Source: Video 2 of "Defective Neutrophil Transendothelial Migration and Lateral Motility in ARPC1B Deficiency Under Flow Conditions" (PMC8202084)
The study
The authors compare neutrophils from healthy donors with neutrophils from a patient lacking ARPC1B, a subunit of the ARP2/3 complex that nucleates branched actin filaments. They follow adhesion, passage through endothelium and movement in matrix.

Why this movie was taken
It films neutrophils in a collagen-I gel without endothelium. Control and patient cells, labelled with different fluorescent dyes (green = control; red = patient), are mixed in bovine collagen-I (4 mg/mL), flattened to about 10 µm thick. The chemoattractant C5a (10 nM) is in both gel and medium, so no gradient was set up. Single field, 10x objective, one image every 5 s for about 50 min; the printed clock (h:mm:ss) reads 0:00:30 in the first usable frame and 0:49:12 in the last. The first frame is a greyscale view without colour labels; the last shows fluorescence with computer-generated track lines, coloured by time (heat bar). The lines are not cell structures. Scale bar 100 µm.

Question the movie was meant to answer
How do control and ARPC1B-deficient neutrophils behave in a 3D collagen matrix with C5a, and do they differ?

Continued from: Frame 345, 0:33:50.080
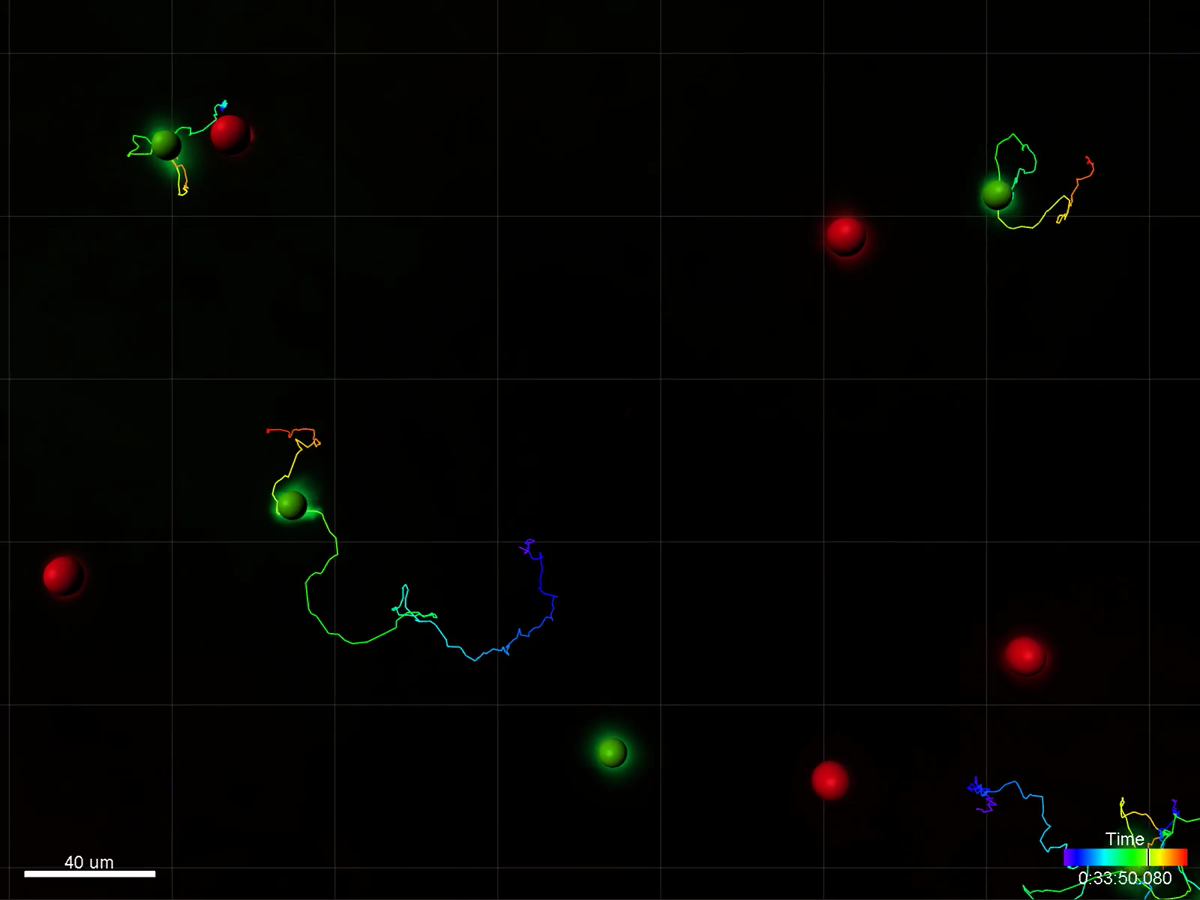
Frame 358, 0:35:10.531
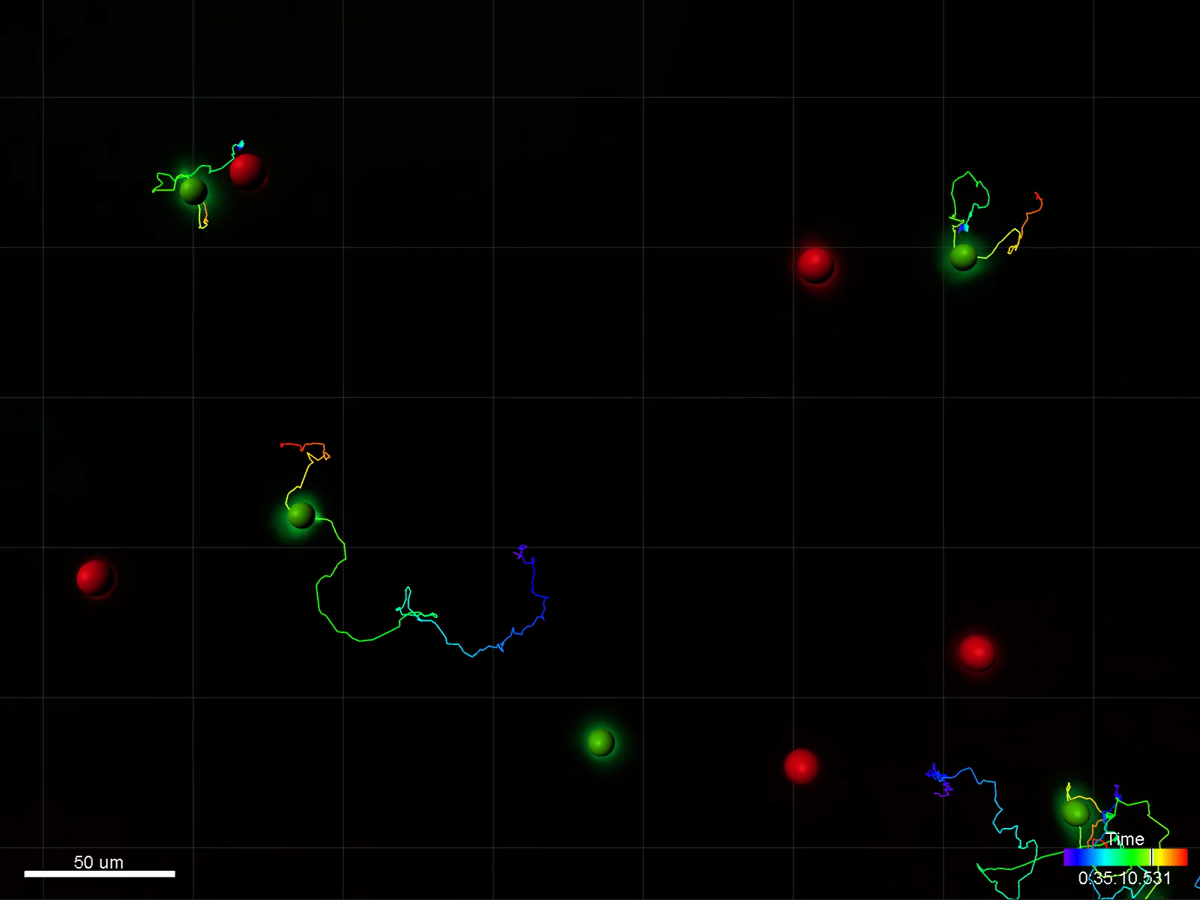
Healthy-donor neutrophils are coming out of their slow phase one by one, as expected if each rebuilds its front independently in uniform C5a. The upper-right control, which had just looped back to within a few micrometres of its origin, now crawls about 10 µm away from it in 80 s (roughly 8 µm/min). Its dye first spreads ahead of the marker, suggesting that cytoplasm fills a new front before the body follows.

The control that left the U-shaped path stays within about 1 µm, but it is reorganising: the dye trailing along its old route is gone, and most now lies on the opposite side. Its rear has probably been pulled in by myosin contraction, so this pause includes repolarisation. The control near its patient neighbour gains about 4 µm along its sideways course, passing by rather than closing in. Another control, reappearing at the lower right, advances a few micrometres.

All five patient cells and the round control remain within about 1 µm, so patient arrest now exceeds 35 minutes, still without a proven cause.

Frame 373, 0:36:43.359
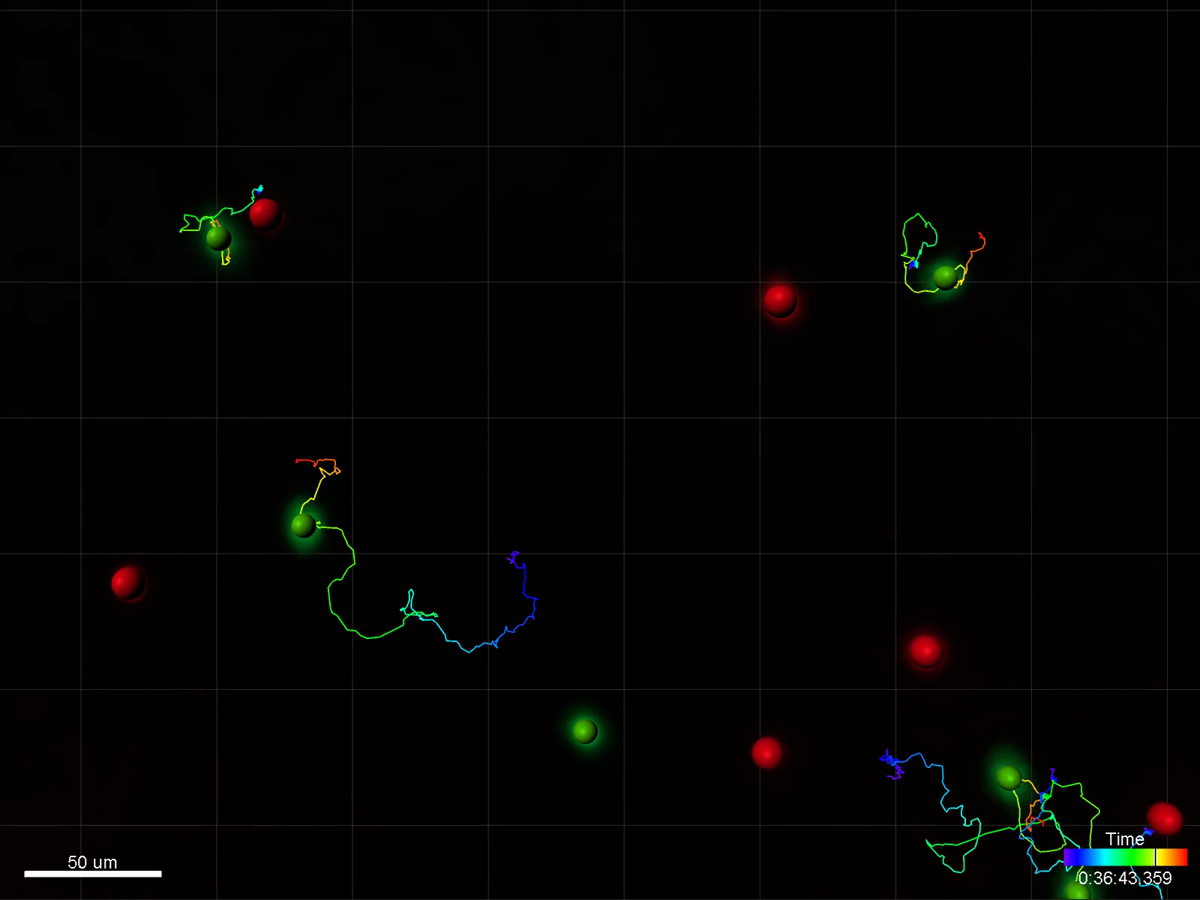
Healthy-donor neutrophils now show both forms of crawling: sustained runs and brief lunges. The upper-right control keeps the heading it adopted last interval, covering about 13 µm in 93 s (roughly 8–9 µm/min), so one front has stayed stable for nearly three minutes. The lower-right control creeps about 2 µm in a minute with dye ahead of its marker, gains about 4 µm between 36:12 and 36:31, then stalls. Cytoplasm thus precedes the body, probably until the nucleus clears a tight pore. Its dye still points forward although its coming path bends sharply aside, so this front will probably be abandoned.

The control from the U-shaped path leaves its pause with about 4 µm of progress, its dye now spread along its next limb, as expected after repolarisation. The control near its patient neighbour gains only 2–3 µm, turning away.

The same five patient cells and the round control stay within about 1 µm; a sixth patient cell, just entering view, also stays put. Arrest continues, cause still open.

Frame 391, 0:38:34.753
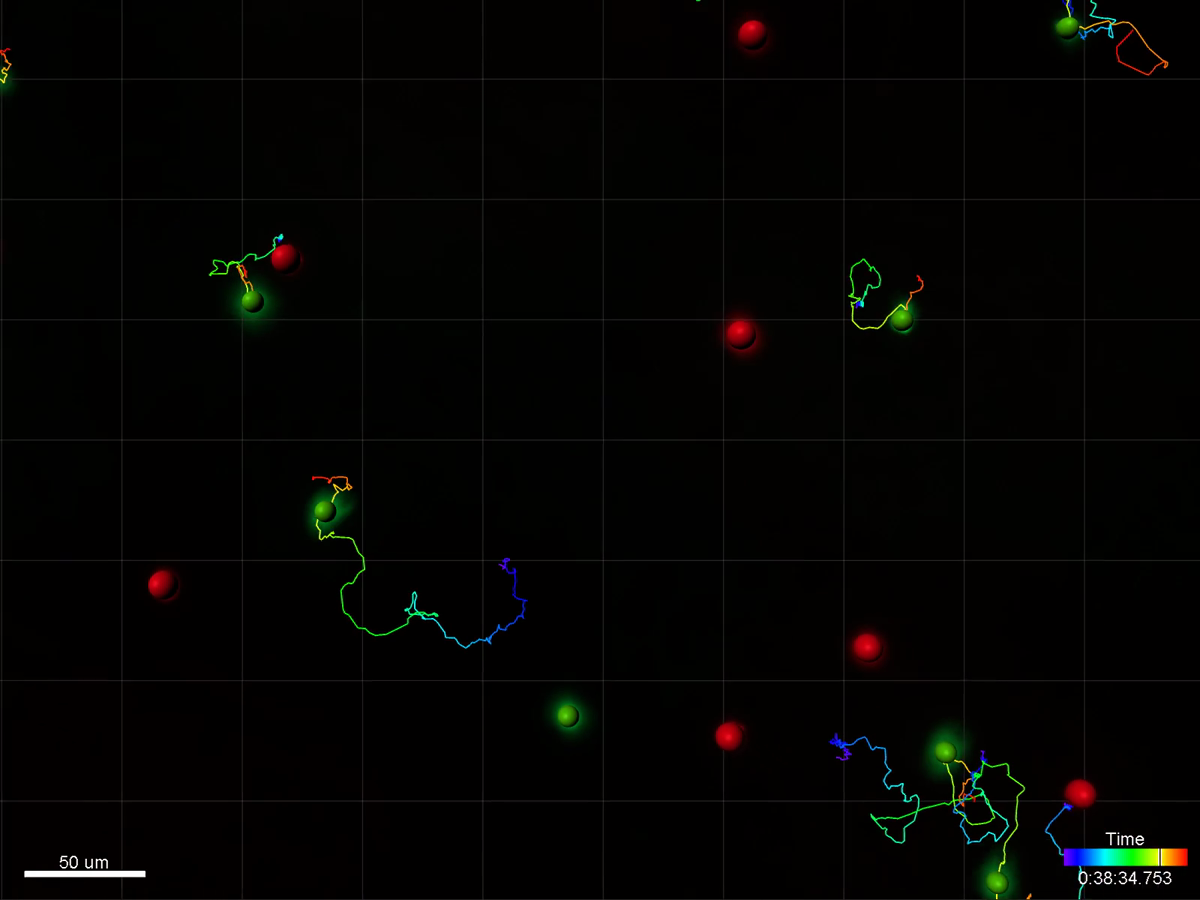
Five healthy-donor neutrophils are now advancing at once, but each steers by its own polarity, as expected of chemokinesis without a gradient. The upper-left control resumes with about 10 µm in the first minute, taking it farther from its patient neighbour, then stalls; its dye again leads the marker, suggesting that cytoplasm fills a front before the body follows. The upper-right control lunges about 8 µm, then turns obliquely back by about 6 µm, so the front that had been stable collapses, perhaps at a tight pore. The control from the U-shaped path climbs its new limb steadily (about 5 µm/min). The lower-right control gains only 3–4 µm, its dye still pointing off its coming path, so the expected turn has not happened yet; the one below it covers roughly 10 µm, mostly late.

The seven patient cells in view and the round control stay within about 1–2 µm. One patient cell sits where an early control track begins and is probably the former lower-contact partner, still in place. Patient arrest now exceeds 38 minutes, cause unresolved.

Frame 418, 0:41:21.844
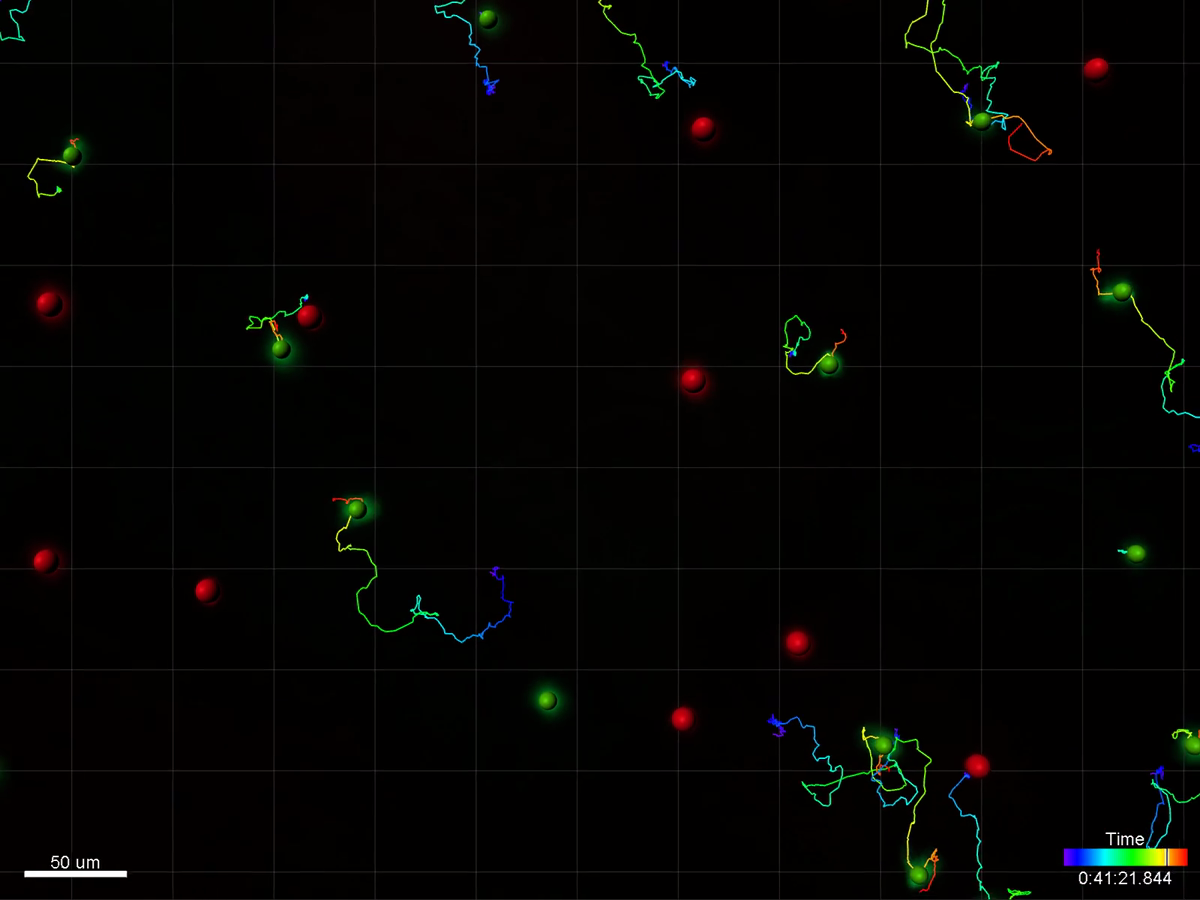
Healthy-donor neutrophils again alternate between running, stalling and turning. The lower-right control finally abandons its old front: it stays put until about 39:00, with dye still bulging along its former heading, then turns sharply and backs away about 11 µm in two steps. The expected turn therefore came late, probably because a rival Rac–ARP2/3 front took over once the first could not pull the nucleus forward. The control below it runs about 19 µm (roughly 7 µm/min). The control from the U-shaped path gains about 11 µm, most of it in one step of about 8 µm near 39:30, into the region its dye already occupied, then slows. The upper-left control and the one that had turned back from its lunge barely move (about 1–3 µm), although their tracks show later travel.

All seven patient cells already in view stay within about 1–2 µm, as does the round control, and three patient cells returning to view have no visible paths. Patient arrest now exceeds 41 minutes across a wider sample, but these data still cannot separate an ARP2/3 defect from poor viability.

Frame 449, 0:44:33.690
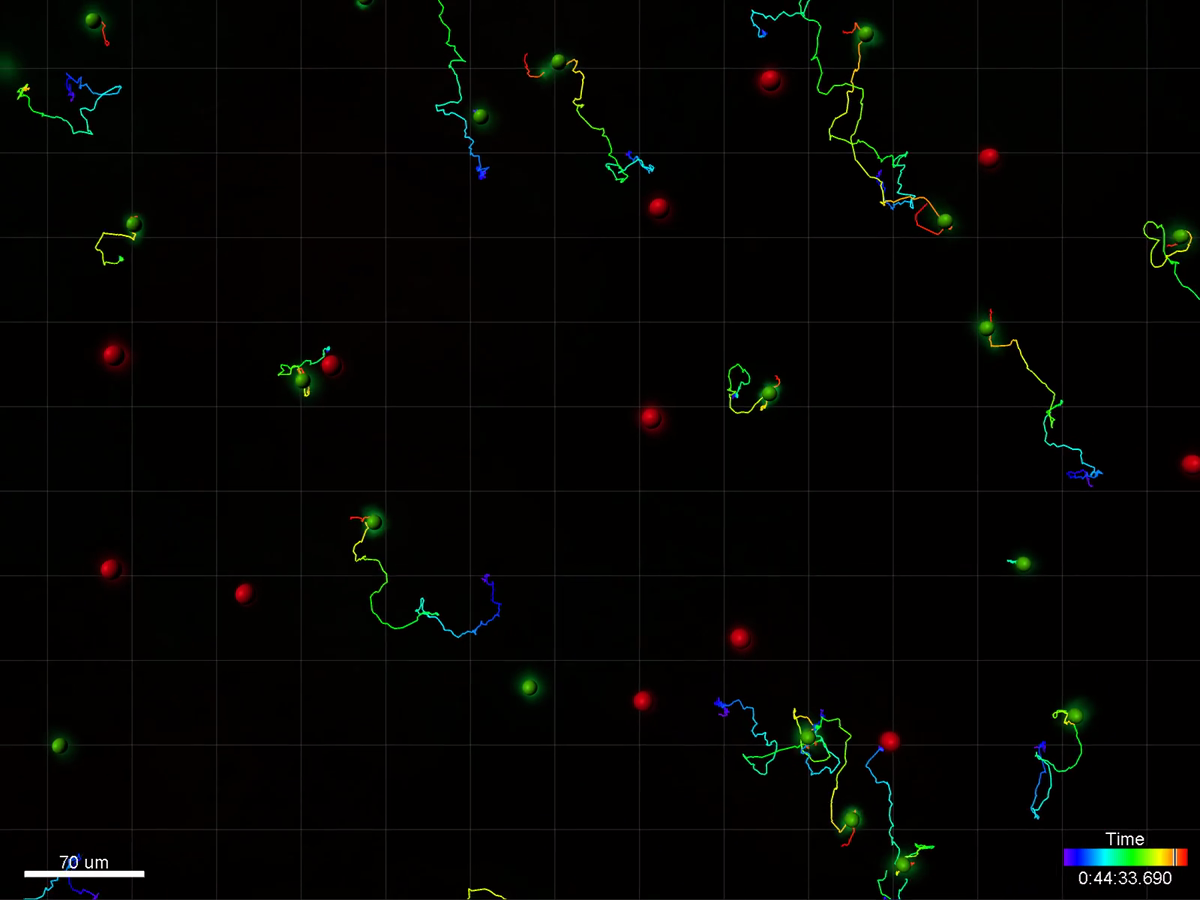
Most healthy-donor neutrophils keep crawling, and the widening view now allows a fairer count: about nine of twelve controls shift by at least 4 µm in just over three minutes, against none of ten patient cells. The fastest control, toward the upper right, runs about 30 µm (roughly 10 µm/min) and bends partway without stopping, so its polarity survives a turn. Another near the right edge nets about 18 µm around a sharp corner, probably following the pores.

Others lose their headings. The upper-left control resumes late, backing about 7 µm toward its former route, and the one that had just run 19 µm doubles back about 10 µm. Such reversals fit competing Rac–ARP2/3 fronts in uniform C5a. The control from the U-shaped path gains only about 4 µm.

Three controls remain still, so healthy cells can also arrest. All ten patient cells stay within about 1–2 µm, beyond 44 minutes. Dye retention and constant position cannot show whether they are alive but unable to protrude.

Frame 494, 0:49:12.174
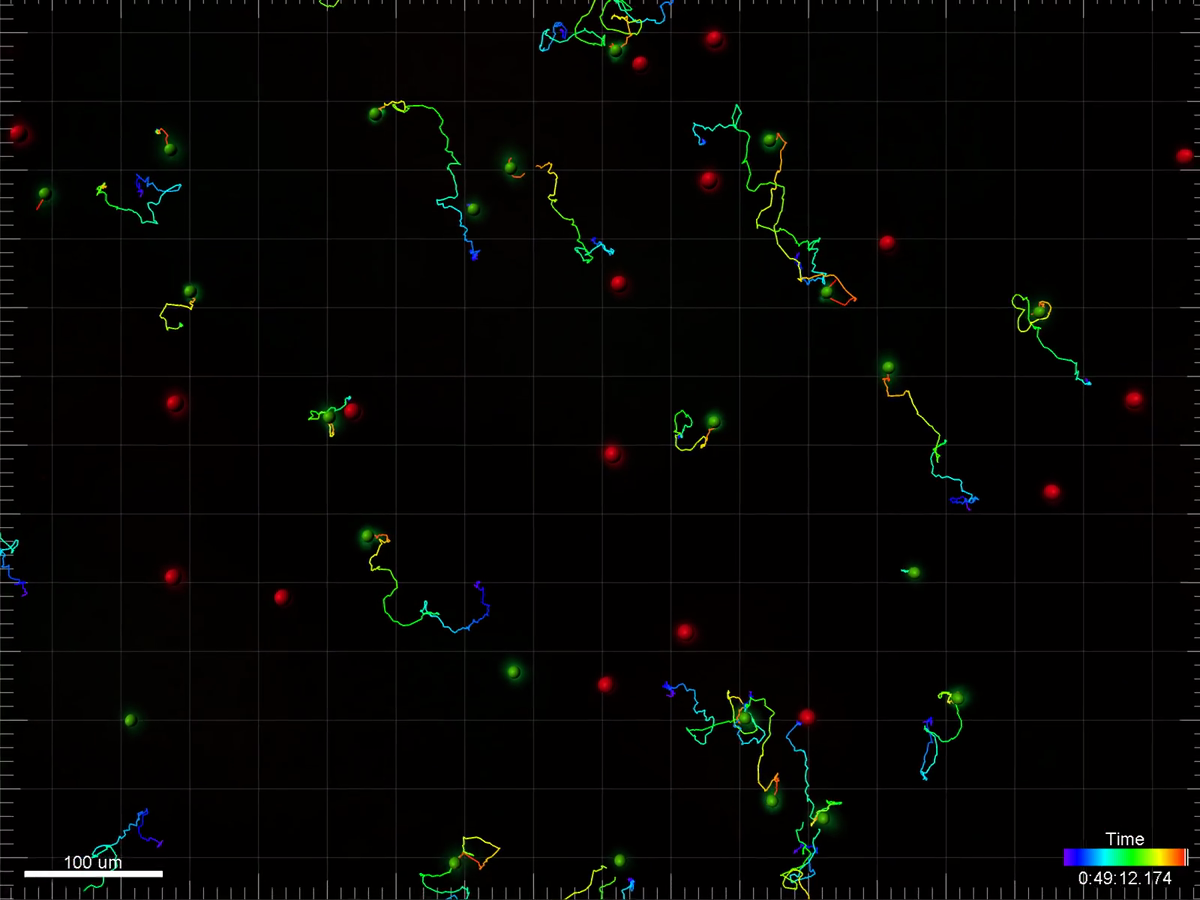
Healthy-donor neutrophils are still restarting and turning at the end, so nearly 50 minutes of uniform C5a has not exhausted their motility. About twelve of eighteen trackable controls shift by at least 4 µm in this interval. The upper-right runner creeps about 5 µm and stalls. It then turns sharply back, first creeping about 9 µm from about 46:50, then stepping about 12 µm between two successive images near 48:20 with its dye lagging behind, probably as a new Rac–ARP2/3 front replaces a blocked one. The U-path control gains about 14 µm, while the round control below it and a few others stay put.

All twelve trackable patient cells remain within about 2 µm. None of the seventeen now in view has a displayed path of its own, although controls crawl through the same gel. In neutrophil-like HL-60 cells, confinement restores movement without ARP2/3 through blebs (PMC6805013), but the first note's expectation that confinement might spare migration is not supported here: no contraction- or bleb-driven travel compensates visibly. Since controls come from another donor and viability is untested, linking the arrest to lost ARP2/3-dependent protrusion remains likely, not proven.

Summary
Healthy-donor neutrophils turned uniform C5a into stop-and-go crawling through collagen, while ARPC1B-deficient cells in the same gel stayed in place. C5a receptor signalling normally activates Rac and ARP2/3 to push out a branched-actin front, while myosin contracts the rear. At 0:30 most cells were round, although some controls were already lobed. Controls then started at different times: about nine had crawled by 7:36, and one left its patient-cell contact after about 11 minutes. The U-path control ran about 15 µm between 15:08 and 16:18 and explored and backed out of a side route by 24:30. It then wound onward and forked by 31:17, and repolarised around 35:10. Others ran at roughly 7–10 µm/min, stalled and reversed, as expected of chemokinesis with fronts repeatedly rebuilt. About twelve of eighteen trackable controls were still moving between 44:33 and 49:12. Trackable patient cells stayed within about 2–3 µm throughout. A few controls also stayed still.

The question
The movie clearly answers how the two populations behave: most controls migrate, some ending over 100 µm from their start, whereas no patient cell visibly travels. The frames at 7:36, 16:18, 35:10 and 49:12 show patient cells holding their places beside moving controls; at 49:12 none of seventeen has its own displayed path. Because both share gel and C5a, a general matrix or stimulus failure is unlikely.

It answers only partly why they differ. Loss of ARP2/3-dependent protrusion is likely, but viability, handling, dye and donor effects remain untested in this gel. In the study's endothelium movie, ARPC1B-deficient neutrophils do flatten and change outline, so a general inability to respond is less likely. There is one field and one patient, and markers hide patient-cell shape for most of the movie.

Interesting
First, patient cells show no partial migration, not even short excursions. This contrasts with neutrophil-like HL-60 cells, in which confinement restores bleb-based movement without ARP2/3 (PMC6805013). Perhaps these collagen pores confine too weakly, or the cells in this gel were unresponsive or dead. The arrest is clear, its cause uncertain. Viability dye, C5a calcium imaging, F-actin imaging, graded confinement and ARPC1B re-expression in neutrophil-like cells would separate these.

Second, controls vary from early to late starters, and some never travel. C5a may need to cross a cell-specific polarisation threshold, or pores may trap some cells. The variation is clear, its source uncertain. Live Rac or PI3K reporters with collagen imaging, across C5a doses, could test this.

Third, the U-path control backs out along nearly its own route (17:44–20:20). The cell may meet a tight pore and reuse a passage it has opened. The retracing is clear in this cell, but the explanation is a guess. Imaging fibres and nucleus together in gels of different pore size would test it.

